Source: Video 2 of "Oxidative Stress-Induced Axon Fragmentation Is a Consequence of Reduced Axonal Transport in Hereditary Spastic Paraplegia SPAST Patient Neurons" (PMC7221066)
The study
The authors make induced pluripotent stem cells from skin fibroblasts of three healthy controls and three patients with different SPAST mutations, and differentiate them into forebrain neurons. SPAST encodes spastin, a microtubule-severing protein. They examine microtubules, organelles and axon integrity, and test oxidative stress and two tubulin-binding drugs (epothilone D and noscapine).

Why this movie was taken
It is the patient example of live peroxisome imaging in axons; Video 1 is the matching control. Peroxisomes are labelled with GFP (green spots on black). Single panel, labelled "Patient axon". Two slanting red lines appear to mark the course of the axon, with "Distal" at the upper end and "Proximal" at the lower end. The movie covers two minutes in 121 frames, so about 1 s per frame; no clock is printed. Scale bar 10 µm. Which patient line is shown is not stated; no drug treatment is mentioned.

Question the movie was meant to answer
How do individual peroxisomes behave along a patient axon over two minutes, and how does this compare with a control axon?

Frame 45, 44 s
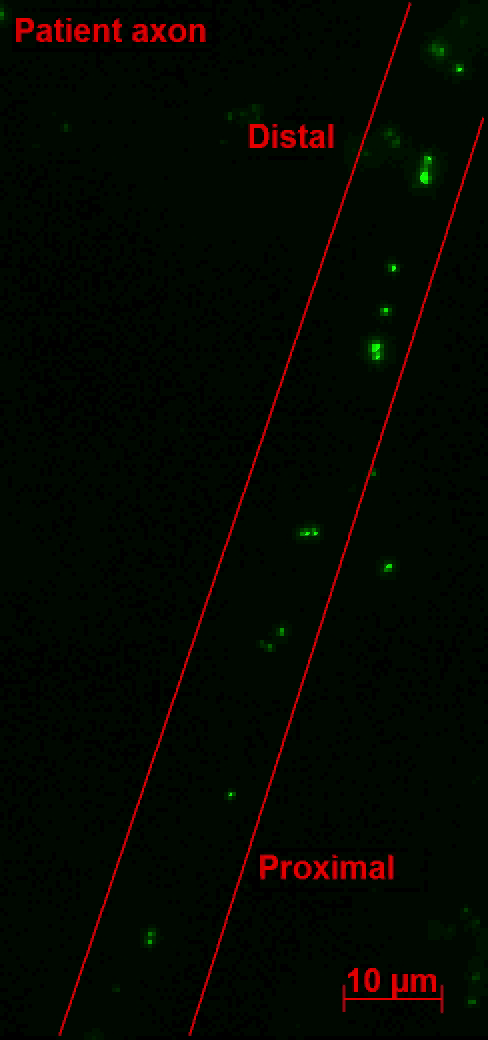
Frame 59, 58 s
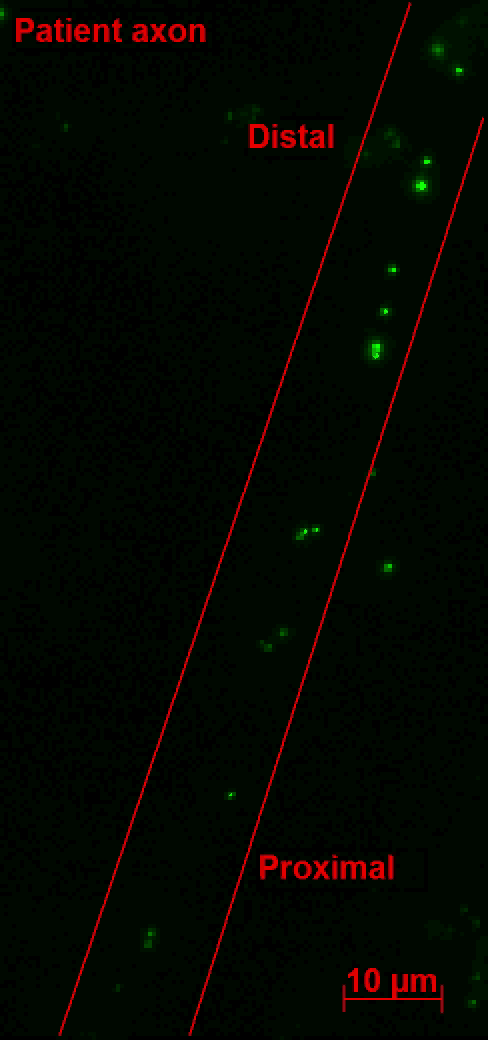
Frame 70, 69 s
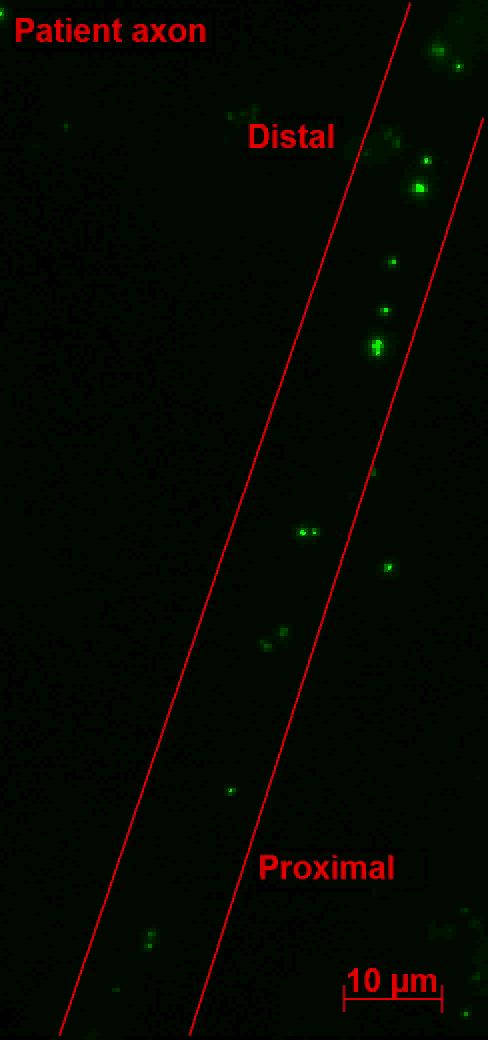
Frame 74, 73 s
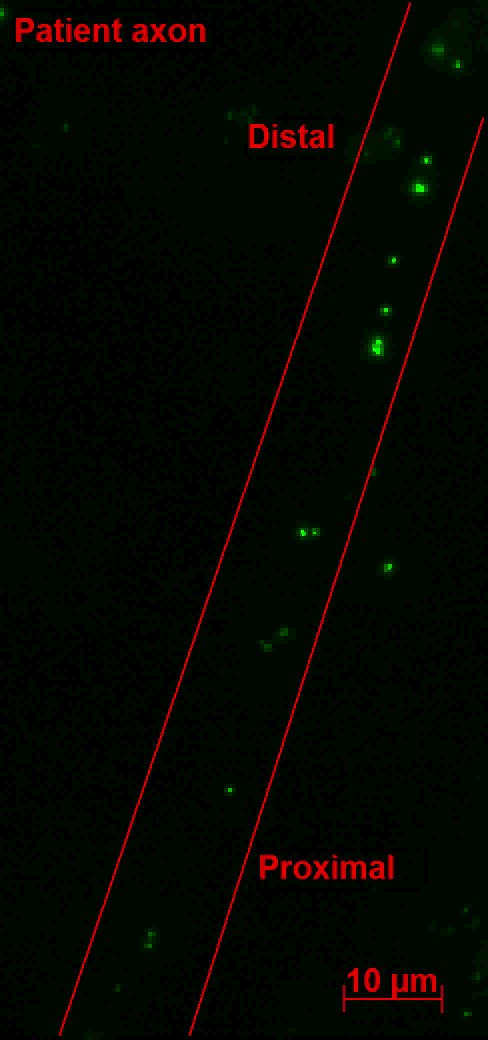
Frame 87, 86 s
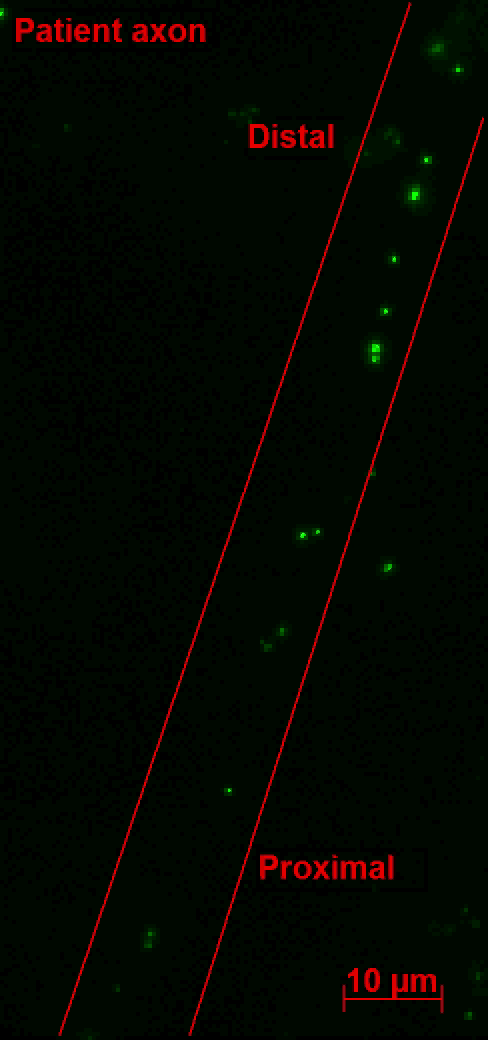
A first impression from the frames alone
Several distant peroxisomes shift distally within the same few seconds while those between them stay still. Between about 65 and 73 s the two-site peroxisome steps about 0.8-1 µm distally. In the same window the whole bright cluster, about 9 µm proximal to it, moves roughly 0.4-0.5 µm distally, and the companion near the distal end is at its most distal position. The lone peroxisome in the proximal third also appears to shift by a few tenths of a micrometre, which is close to the pixel limit. The peroxisome lying between the two-site one and the cluster does not move, nor do the one the runner passed, the runner itself or the bright peroxisome outside the axon. Stage drift or whole-axon sliding is therefore unlikely. The two-site peroxisome and the cluster also both lie slightly distal near 34-37 s and more proximal by 44-58 s. Inference: some peroxisomes share a long mechanical element, such as a sliding microtubule or an ER tubule, and others do not. Some 'confined jostling' would then be passive motion of the cytoskeleton or ER. Spastin cuts microtubules and has an ER-associated isoform, so this coupling could differ in patient axons.

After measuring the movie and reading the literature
Peroxisome shifts nearly coincide once, coupling not shown
In one patient axon 4 of 14 tracked peroxisomes or groups each shift slightly toward the axon tip within about four frames while most others stay still, but the steps are staggered, mostly do not reverse together and do not recur, so a shared mechanical link is not shown.

What is missing comes first. The movie has no microtubule or ER label and there is no second patient movie, so the proposed shared mechanical element cannot be tested directly. Indirect tests mostly went against it, and one of them is weak.

What is seen: 4 of 14 tracked spots or groups along this axon step toward the tip, 8 stay within about 0.11 µm and 2 move slightly the other way; the single off-axon reference stays still. The steps are 0.37 µm for the distal companion at frame 64.8, 0.35 µm for the cluster at 67.1, 0.34 µm for the lone proximal peroxisome at 67.0 and 0.94 µm for the two-site peroxisome at 69.0. Both cluster peaks move together. Stage drift and whole-axon sliding do not fit.

The steps are staggered over about four frames, in an order that does not follow position along the axon. Cluster and companion return together at frame 75; the lone peroxisome stays out until about 95 and the two-site one goes further out at 80. The same four also make distal shifts at other times, in 9-19% of windows.

Is the coincidence more than chance? Within this episode perhaps: among the four movers mean r is 0.22 (p 0.012), and two-site with lone gives 0.55 (p 0.017). It does not recur. In frames 81-121, 5 of 6 mover pairs correlate negatively, and the correlation of two-site, cluster and lone falls from 0.25 to 0.06 (p 0.24) without frames 60-80. Counting coincident steps gives p from 0.002 to 0.89 depending on choices, and that test finds one injected shared step in only 35 of 60 simulations. The event was picked by eye, so small p values are optimistic. The earlier episode holds in sign for two-site and cluster, but the cluster's 0.16 µm is matched by a still spot. The control movie shows no excess coincidence, with a blunter filter, and one movie per genotype says nothing about spastin.

Best reading: near-coincident independent steps of restless peroxisomes (about 68%). Brief local coupling remains possible (about 25%).

The source paper reports speeds, Brownian and saltatory movement and numbers, not pairwise timing; Figure 3 shows only fixed microtubules. Its 2 s interval leaves the clock uncertain. The nearest opened papers describe short oscillating neuronal peroxisomes and docked axonal mitochondria carried with the microtubule meshwork. Proven coupling would be a new case of a known kind; what is new now is one unexplained near-coincidence.

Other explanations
1. Shared mechanical element (sliding microtubule, ER tubule, local stretch), about 0.25. For: same direction in 4 movers, off-axon spot still, mover correlation above shuffle in this episode, joint return of cluster and companion. Against: staggered onsets, unequal amplitudes, 2 of 4 do not return, no recurrence in frames 81-121, 8 of 14 spots still and 2 opposite. A single element would have to span from companion to lone peroxisome, over 60 µm. The direct test, labelled microtubules or ER, cannot be run here.
2. Stage drift, raster jitter or whole-axon sliding, below 0.03. The off-axon reference and 8 of 14 spots do not shift.
3. Focus change or pixel quantisation, about 0.04. Three of four steps are near one native pixel, but both cluster peaks shift together and neighbours stay still.
4. An unlabelled large cargo pushing peroxisomes in turn: untestable; the non-monotonic order argues against one cargo.

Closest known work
Nearest opened: PMC6307868 (passages): most neuronal peroxisomes make very short oscillating movements, read as thermal motion and attach/detach from the cytoskeleton. Same: confined peroxisome motion in neurites. Differs: no pairwise timing in the passages read.
PMC3823856 (passages): docked mitochondria report bulk forward movement of the axonal microtubule meshwork. Same: organelles carried passively in axons. Differs: whole-array, growth-related.
PMC4882512 (passages): SPAST patient olfactory cells, saltatory and Brownian-like peroxisome motion, each peroxisome described singly.
PMC13015778 (reference-list passage opened; abstract): model of cargo co-migration with moving microtubules, exemplified by nuclei.
Kulic et al. 2008 PNAS (PMC2481308, not open; citation seen): from memory, peroxisomes in insect S2 cells move in unison as microtubules move. A lead, not a checked comparison.
Left as new: only a single near-coincidence in one human patient axon, without demonstrated coupling.

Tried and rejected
Not possible: labelled microtubules or ER, raw data, second patient movie. Came out against coupling: recurrence in frames 81-121 (5 of 6 mover pairs negative), mean correlation without frames 60-80 (0.06, p 0.24), coincidence with runner and triplet (p 0.46), all on-axon spots (r 0.045, p 0.072; 0.022, p 0.27). Came out for: mover-only tests.
Event-count p across thresholds, windows and smoothing: 0.002 to 0.89, and weak power. Lagged correlations peak with cluster leading two-site and lone by 2-3 frames, which neither proves nor excludes an elastic link.
Rejected: drift and raster jitter (off-axon SD 0.03 µm), duplicate frames (none exact), rearrangement within the cluster. First-pass control tracks were captured by runners and replaced by fixed windows with a 7-frame median; that filter also weakens the patient event test, so the comparison is blunt.

